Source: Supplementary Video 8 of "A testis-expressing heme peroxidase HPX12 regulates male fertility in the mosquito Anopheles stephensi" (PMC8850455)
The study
The authors inject adult males with double-stranded RNA against HPX12, or against bacterial LacZ as control, and examine the male reproductive organ, the sperm and the fertility of females mated with these males.

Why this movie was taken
The caption gives only the number and the text does not cite this video individually. It is probably one of the live recordings of freshly dissected male reproductive organ, pressed gently under a coverslip so that it ruptures and releases live sperm into saline. Whether the male was control or HPX12 knockdown is not stated; a mated female's sperm store (spermatheca), also gently cracked open in this study, cannot be excluded. Single panel, transmitted light with no fluorescent marker; the colour is not a signal. The methods describe a 40x objective (400x) for sperm videos. No labels, clock or scale bar in the frames shown; frame interval not given.

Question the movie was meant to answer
What do the dissected tissue and the sperm look like, and do the sperm move, and how?

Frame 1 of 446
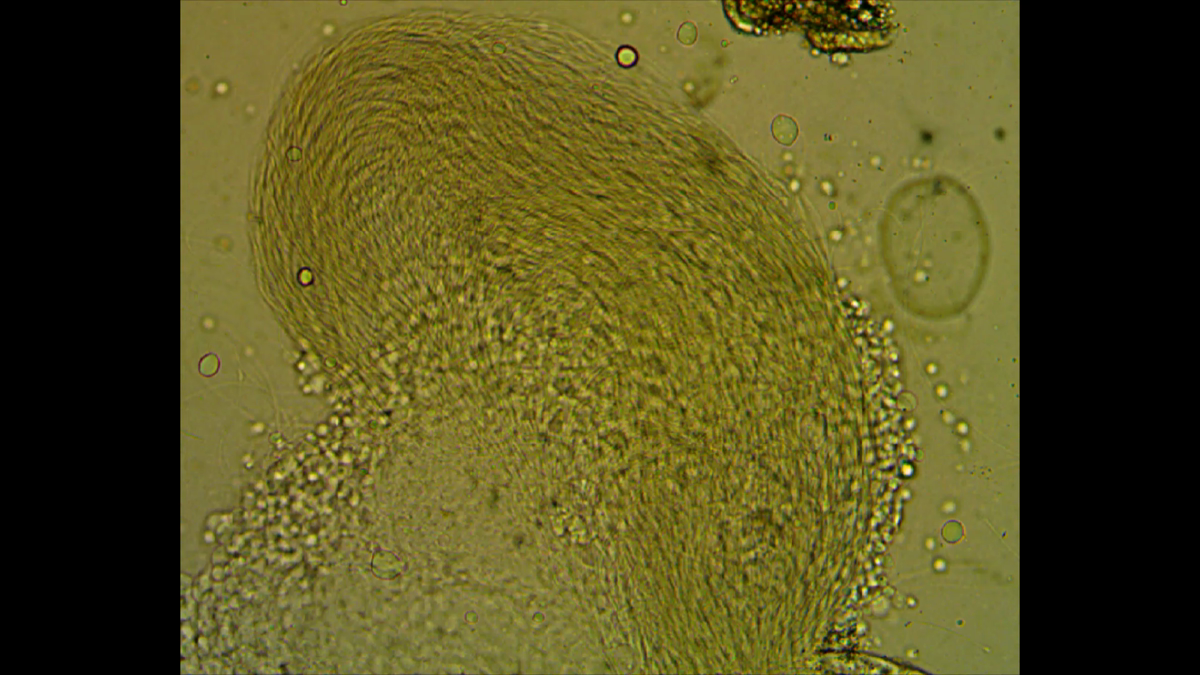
The sperm of this mosquito lie packed side by side in a dense, curving mass that has probably been squeezed out of a ruptured testis or seminal vesicle. Fine parallel striations follow its length and turn around the rounded end, as expected of long flagella aligned like a swirl of hair. No cellular wall is obvious around that end, so the sperm may be held together mainly by packing and seminal material. A few faint single threads in the saline nearby are probably sperm already free.

In mosquitoes generally, sperm mature in bundles within testicular cysts, wait in the seminal vesicle, and leave with accessory-gland secretions at mating; the female keeps them alive in her spermatheca. Each flagellum is driven by dynein on its axoneme and powered by mitochondrial derivatives. HPX12 is a heme peroxidase, so its loss could plausibly disturb the redox balance that protects sperm, though this male's treatment is unknown.

The refractile globules along both flanks could be secretory granules, lipid or rounded germ cells; the grainy region inside the curve may be gland secretion or disrupted tissue. No dark spermathecal capsule is visible, which favours a male source without proving it. Order alone does not show viability: whether these flagella beat needs the following frames.

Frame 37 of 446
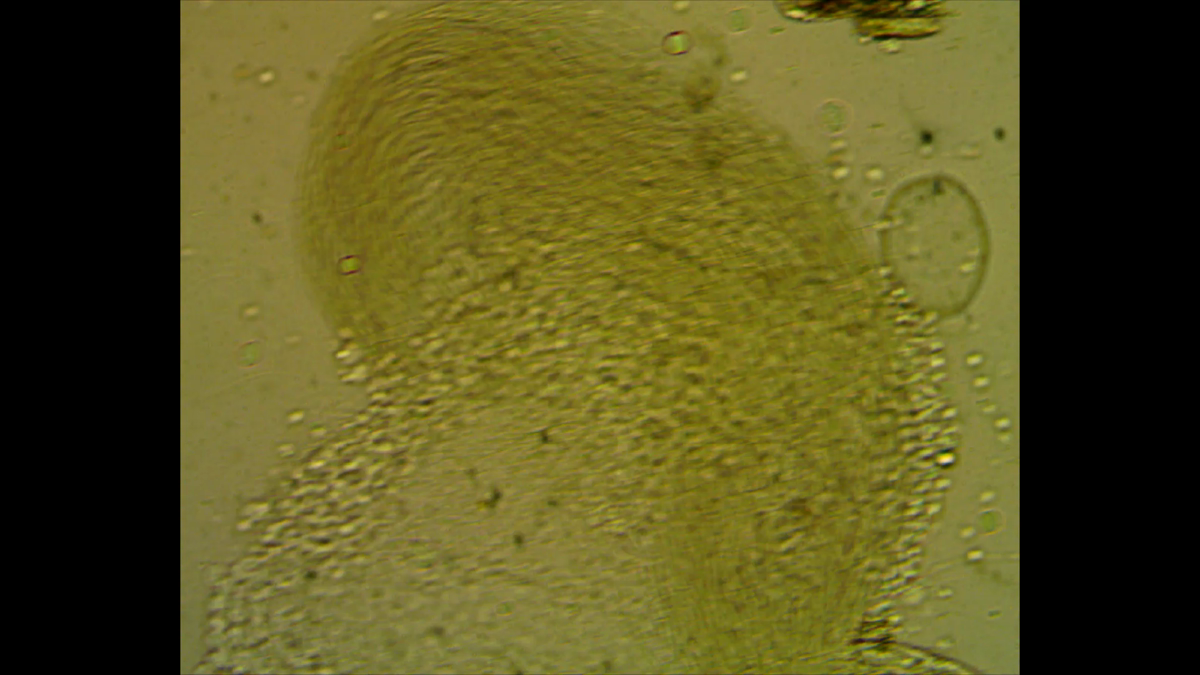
The sperm mass holds together and releases no visible stream of sperm over this interval. Its rounded end, the globules along both flanks and nearby free droplets shift back and forth together, then jump together by a similar amount in the last frame. That shared displacement points to the preparation being moved, not to sperm swimming. The oval ring beside the mass stays put while the tissue slides up to it, so it is probably dirt in the optics and not a cell.

Within the mass, the fine striations vary slightly between the sharper frames. Packed flagella bending in place could cause this, but small shifts and image noise could too, so beating is not established. The later loss of striation is motion smear, probably with some defocus, not flagella losing alignment.

Staying packed does not mean the sperm are immotile: flagella pressed side by side, perhaps in viscous seminal material, may beat without separating. Sperm at the loosened outer margin are the better test.

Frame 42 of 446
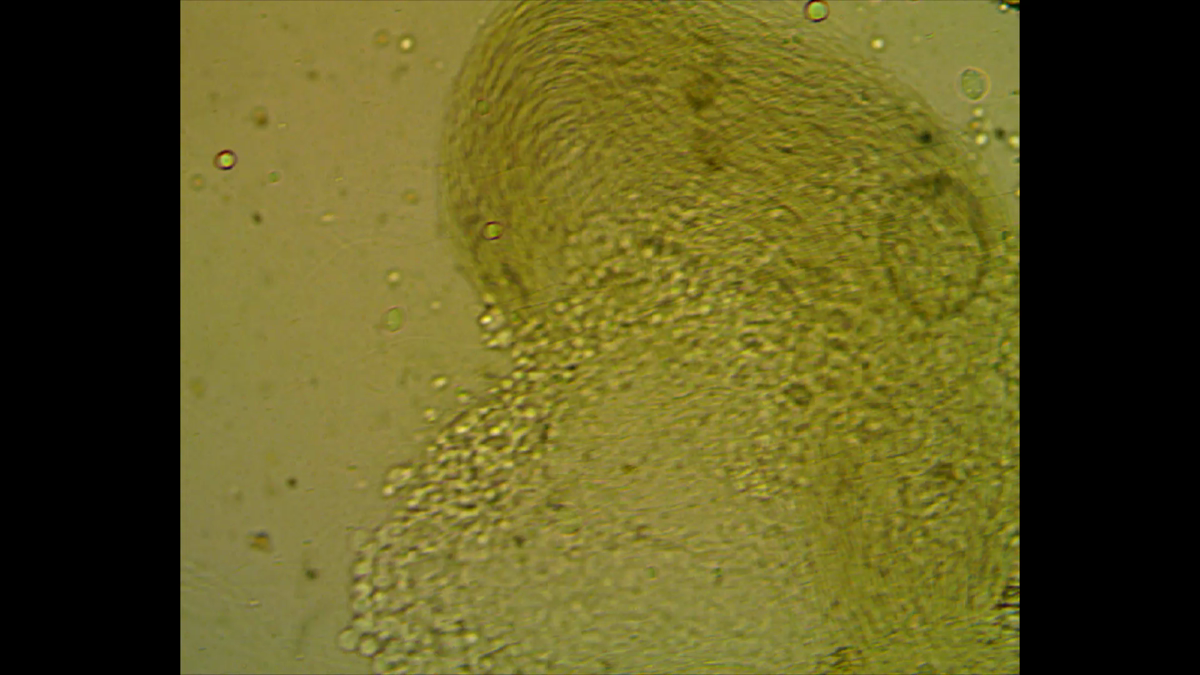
The sperm mass is still carried as one piece, with no sign that swimming drives it. Its rounded end, the globules on its flank and free droplets in the saline all travel the same distance in the same direction, as expected when the slide is moved. The oval ring stays in place while the tissue passes across it, which strengthens the reading of dirt in the optics.

As the motion slows, the curved striations return in the same swirl, so the flagella kept their alignment and the earlier blur was indeed smear. The mass neither splays nor sheds sperm during the move, suggesting that close packing, probably with viscous seminal material, holds it together.

The flank globules, stretched by smear earlier, are now distinctly round and clustered, with some larger ones at the far end. That fits secretory granules or rounded germ cells, but no nuclei are resolved to decide. Flagellar beating remains untested while the whole field is moving.

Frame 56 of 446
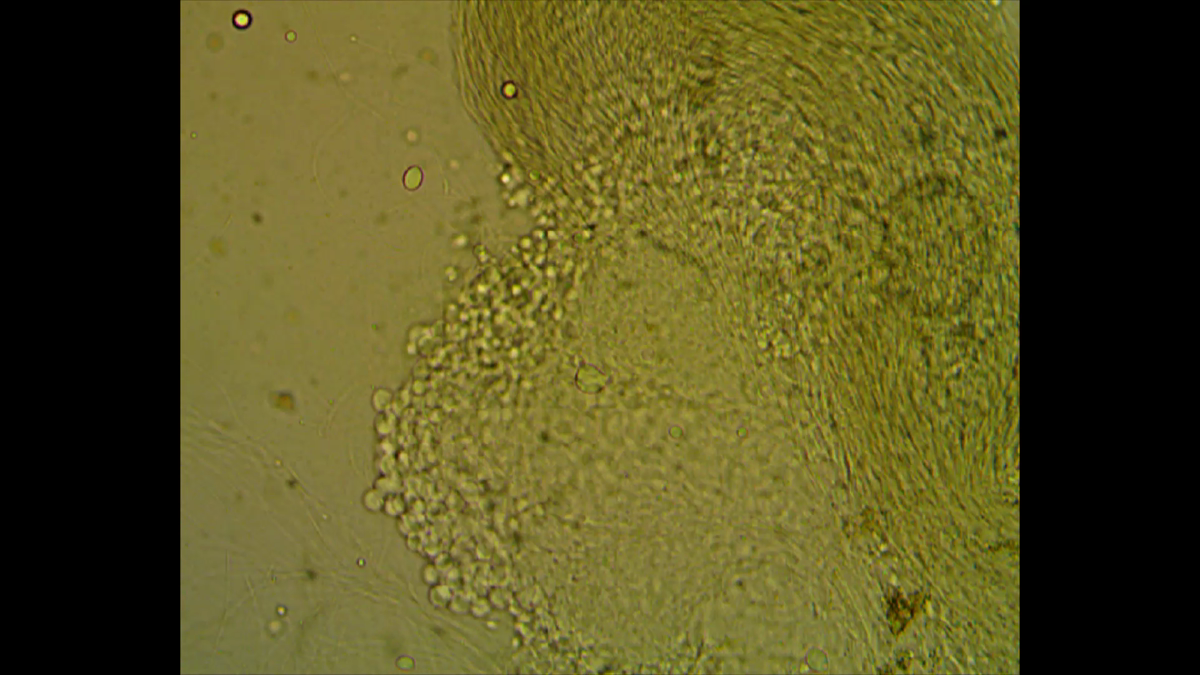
The sperm lie in a broad, continuous band that bends round and runs back beside a paler, grainy lobe, with the flagella still aligned along its length. The lobe's rounded outline suggests separate tissue or secretion, perhaps part of an accessory gland, although disrupted testis is also possible; the short dark line near its middle stays in place as tissue passes, so it is optical dirt and not an edge of the lobe. The round globules now in view mostly fringe this lobe and bulge into the saline, as they also do along the band's outer flank at the start. They could be swollen cells, membrane blebs or secretory droplets.

Tissue and free droplets are again carried together, so this travel is not swimming. Loose threads lie in the saline beside the lobe, singly and in near-parallel groups. They are probably sperm freed before or during dissection, since no sperm is seen leaving the band. No flagellar wave can be followed along them, and the shorter, wavier striations within the band could reflect focus and smear as well as bending, so motility remains unproven.

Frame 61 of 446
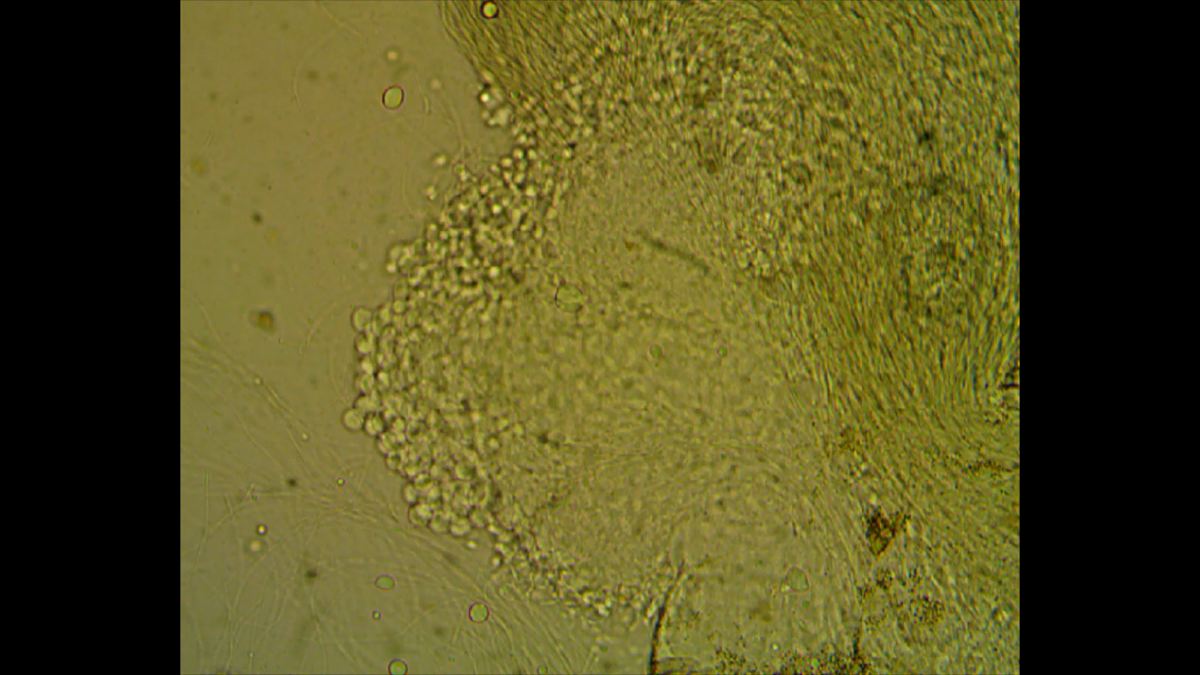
The sperm band stays intact as the preparation is moved again: globules, pigmented clump and free droplets all shift by the same amount, so swimming explains none of this travel. Farther along, the band grows paler and frays into looser, near-parallel strands, consistent with flagella that are less tightly packed there.

Brown-black granules have come into view in several patches beyond the clump seen before. They could be pigment cells or fat body torn from the organ's sheath, though debris is possible. A dark, sharp curved edge next to them may be a fold or torn border of sheath or duct.

The pale lobe also contains, or is overlain by, faint arching threads, so it may not be purely secretion.

More loose threads, probably sperm, fan through the saline below the globules. No beat can be followed along them, leaving motility unresolved.

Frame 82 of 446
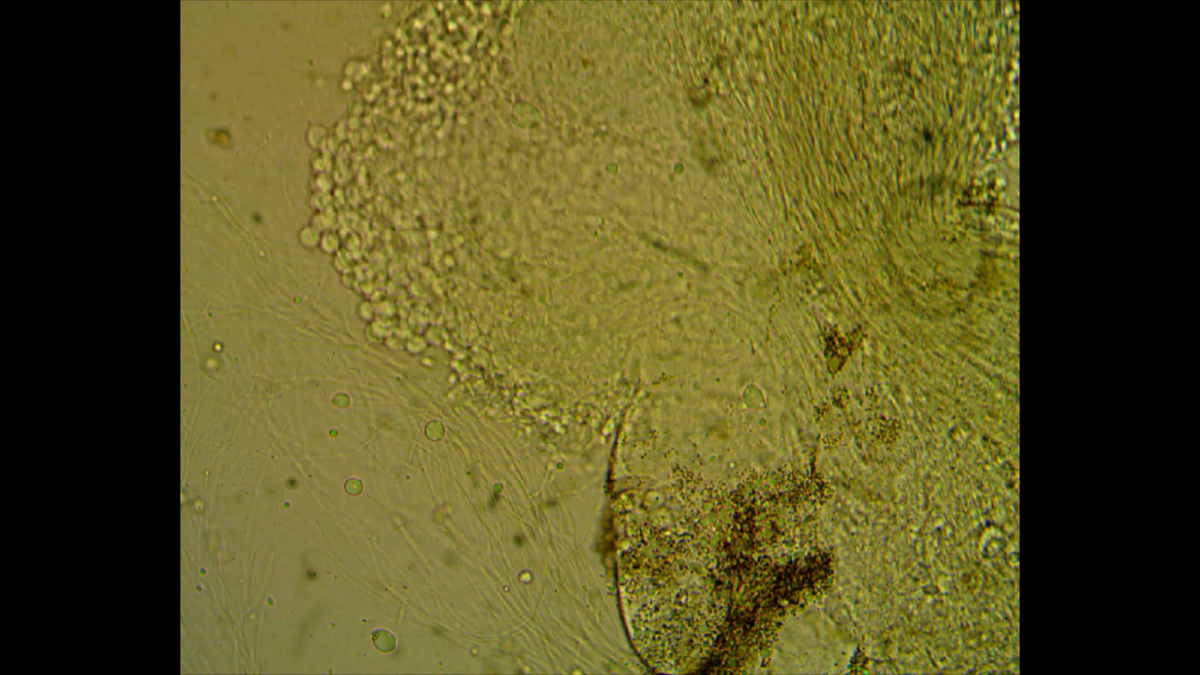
The sperm mass and its torn surroundings are still carried together by the preparation's movement, then come almost to rest, with no burst of release. The last stretch is a fairer test of motility: the free threads keep nearly the same fanned layout, so no vigorous swimming is apparent, but fine, fast beating could escape this resolution and frame spacing.

The tissue beyond the pale lobe is now better exposed. Brown-black granules lie in dense aggregates beside a smooth, sharply curved border, their speckling clearer as motion smear ends and focus probably improves. They could be pigmented sheath or fat-body cells, since mosquito testes commonly carry such a covering. However, the stiff-looking border also fits a cuticle fragment, possibly from a cracked spermathecal capsule, so my early argument for a male source from the absence of a capsule is now weaker.

Loose sperm-like threads run under the globules toward this border, perhaps having escaped through a tear nearby, although no opening is resolved. The dark arc within the sperm band stays fixed as tissue passes, so it is probably optical dirt.

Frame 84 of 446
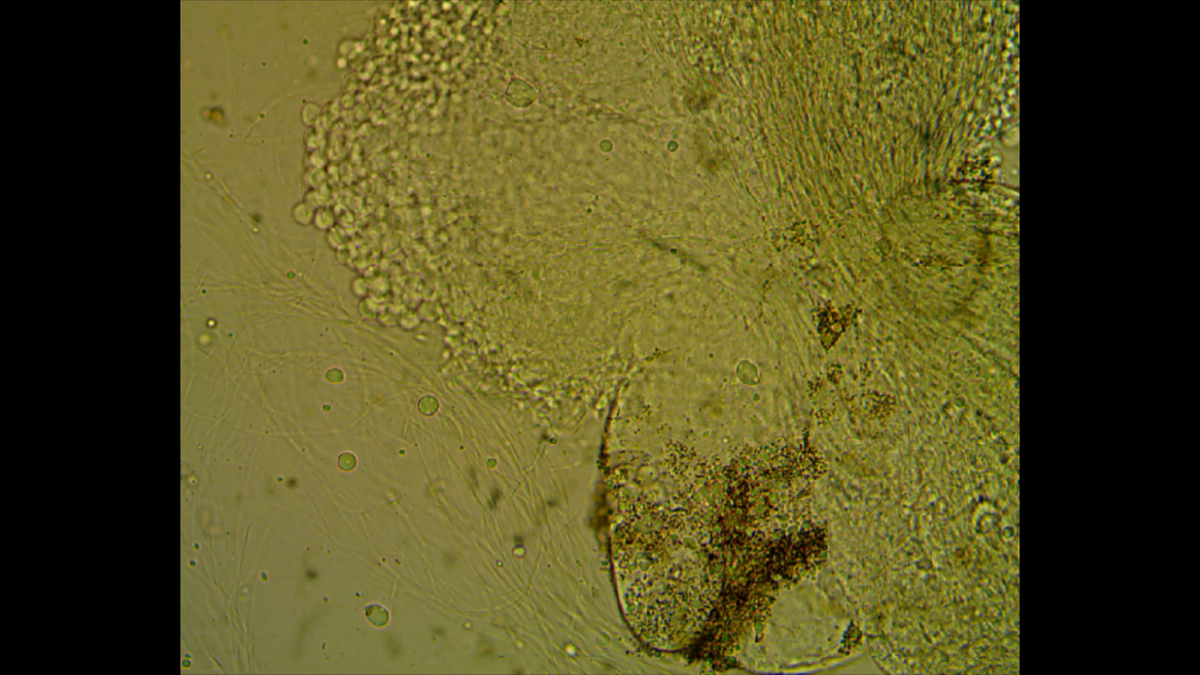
The sperm band and its surrounding tissue do not visibly change in organisation. Sperm, globules, pigment and most free droplets all shift together by nearly the same small distance, so the preparation is still being moved. The loose threads keep their fanned and looping layout as they travel, and no sperm visibly leaves the band. A bending wave could not be separated from this shift over so short an interval, so motility is still untested.

The move does show more of the pigmented structure. Its smooth border turns round into a rounded lower end, and this border continues beneath a clear, unpigmented, thin-edged patch next to the densest granules. At its other end the border fades into the pale lobe, so it need not be a closed bag. The structure is see-through between separate brown-black granules, which fits a thin sheath bearing pigment cells, perhaps torn testis covering, better than the evenly dark, hardened wall of a spermathecal capsule. This partly reverses my last note's lean toward cuticle, although a capsule fragment remains possible. The clear patch could be a swollen piece of sheath or a trapped bubble or droplet.

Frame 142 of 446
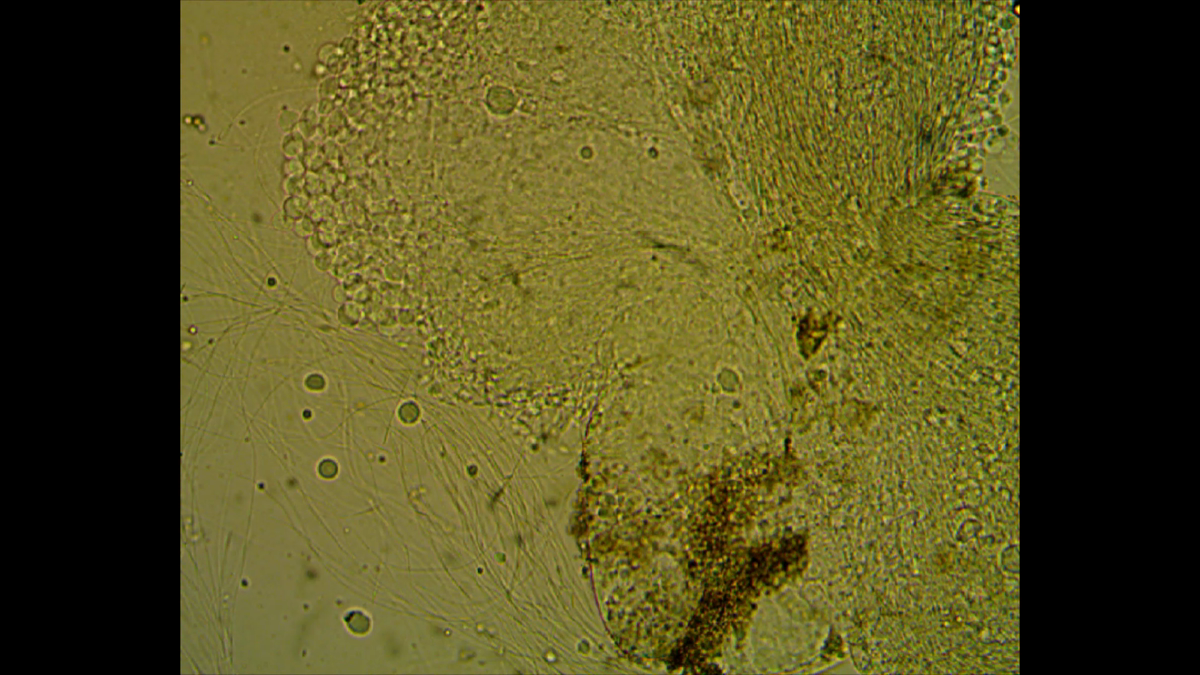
The free sperm prove far more numerous than they first looked, and they lie at a different depth from the pigmented structure. As focus shifts to their level, the pigment granules blur while long, thin threads sharpen throughout the saline. Their sudden clarity is therefore not a fresh release; the packed band keeps its outline and sheds no visible stream.

Many threads run nearly parallel along the globule-covered margin toward the pigmented border, and a few straighter ones cross the fan near the globules. The short dark dash at that crossing is optical dirt and not a knot of sperm. The near-parallel layout suggests long flagella that kept some of their bundle order, or were combed by flow, after leaving the tissue. Once sharp, the threads keep nearly the same curves and crossings, apart from a small drift shared with the tissue. No sperm visibly swims away, but fast, small beats could still be missed between these frames.

The globules now show as closely pressed, clear-centred outlines, fitting swollen cells or vesicles more than dense granules, though no nuclei are resolved.

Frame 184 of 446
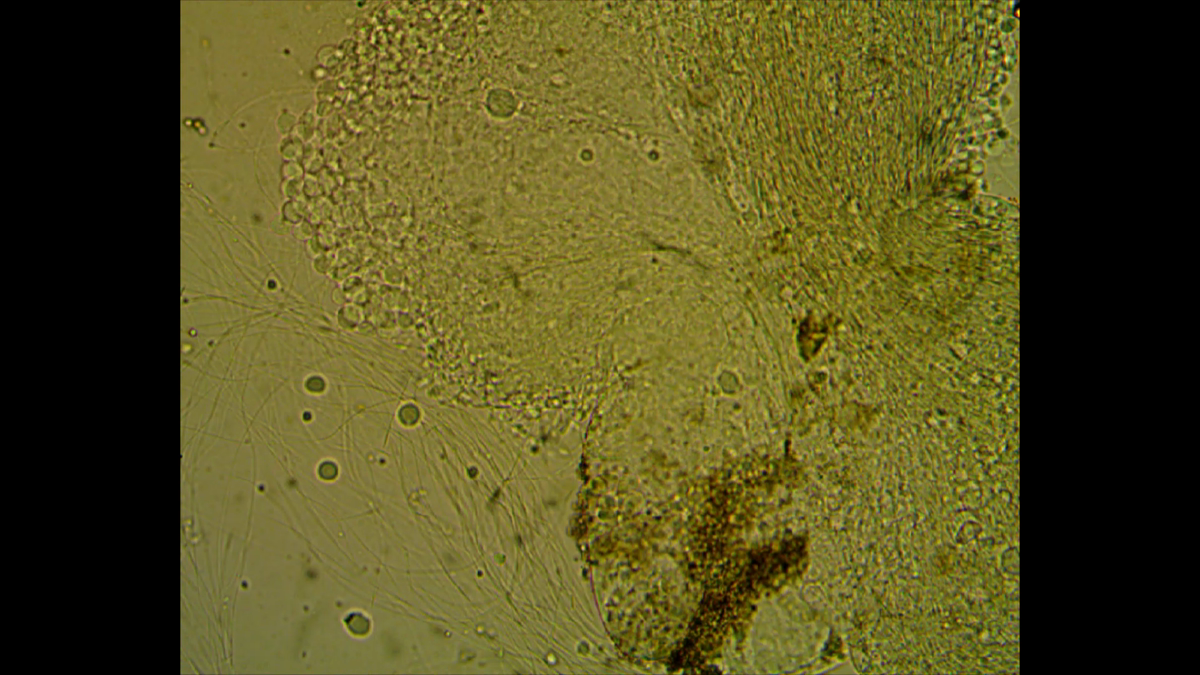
The sperm neither disperse nor swim away during this stretch, which is the fairest test of motility so far because the preparation lies almost still. The fanned threads keep their main curves, and the packed band keeps its outline and alignment. One free thread beside the globule fringe is a small exception: an open hairpin at its end closes within roughly the first third of the interval while the droplets next to it stay in place. This is one slow shift with no repeated bend, so relaxation, fluid drift or a focus change could cause it as well as flagellar activity.

Within the band, the fine striations differ in detail from frame to frame, while the pigment granules and globules stay nearly the same. Flagella bending in place could do this, but thin, low-contrast threads also change most with noise and slight focus drift. No wave can be followed along a single flagellum.

Lack of progress need not mean the sperm are dead. In Aedes aegypti, sperm in the male's seminal vesicles are mostly inactive and become rapidly motile almost at once when deposited in the female (PMC6898104). Sperm spilled into saline here may similarly lack their trigger, or be held by tangling, but with the male's treatment unknown, their stillness cannot be linked to HPX12.

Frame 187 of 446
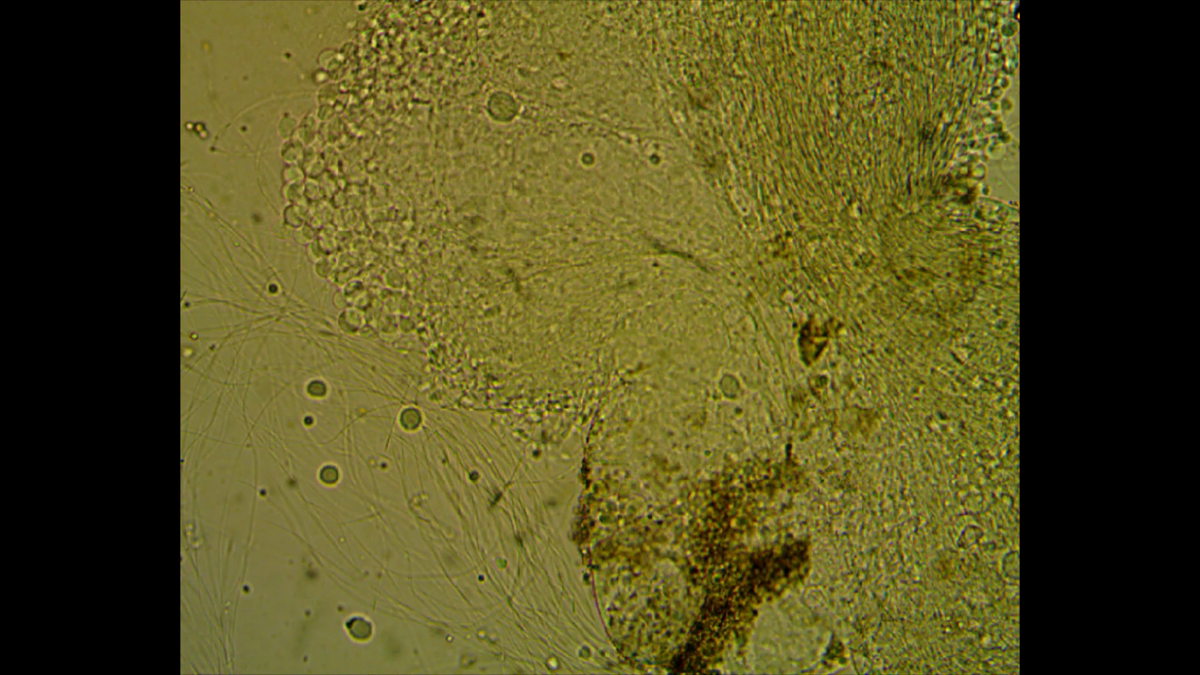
The sperm and surrounding tissue show no visible change in organisation over this very short interval. The preparation holds still, then the globules, pigment, free droplets and loose threads all step by the same small distance in the last frame, so the slide or stage moved and the sperm did not swim. The free threads keep their fan, and the packed band sheds no sperm.

A few fine parallel strands along the edge of the pale lobe, running from the sperm band toward the pigmented structure, travel with the pigment without splaying or bending. They could be a thin bundle of flagella or folds of the organ's sheath; their stillness cannot decide between these.

So few frames cannot reveal a slow flagellar wave, and the shared step would mask a small one. Motility therefore stays unproven, with no new evidence for or against quiescence.

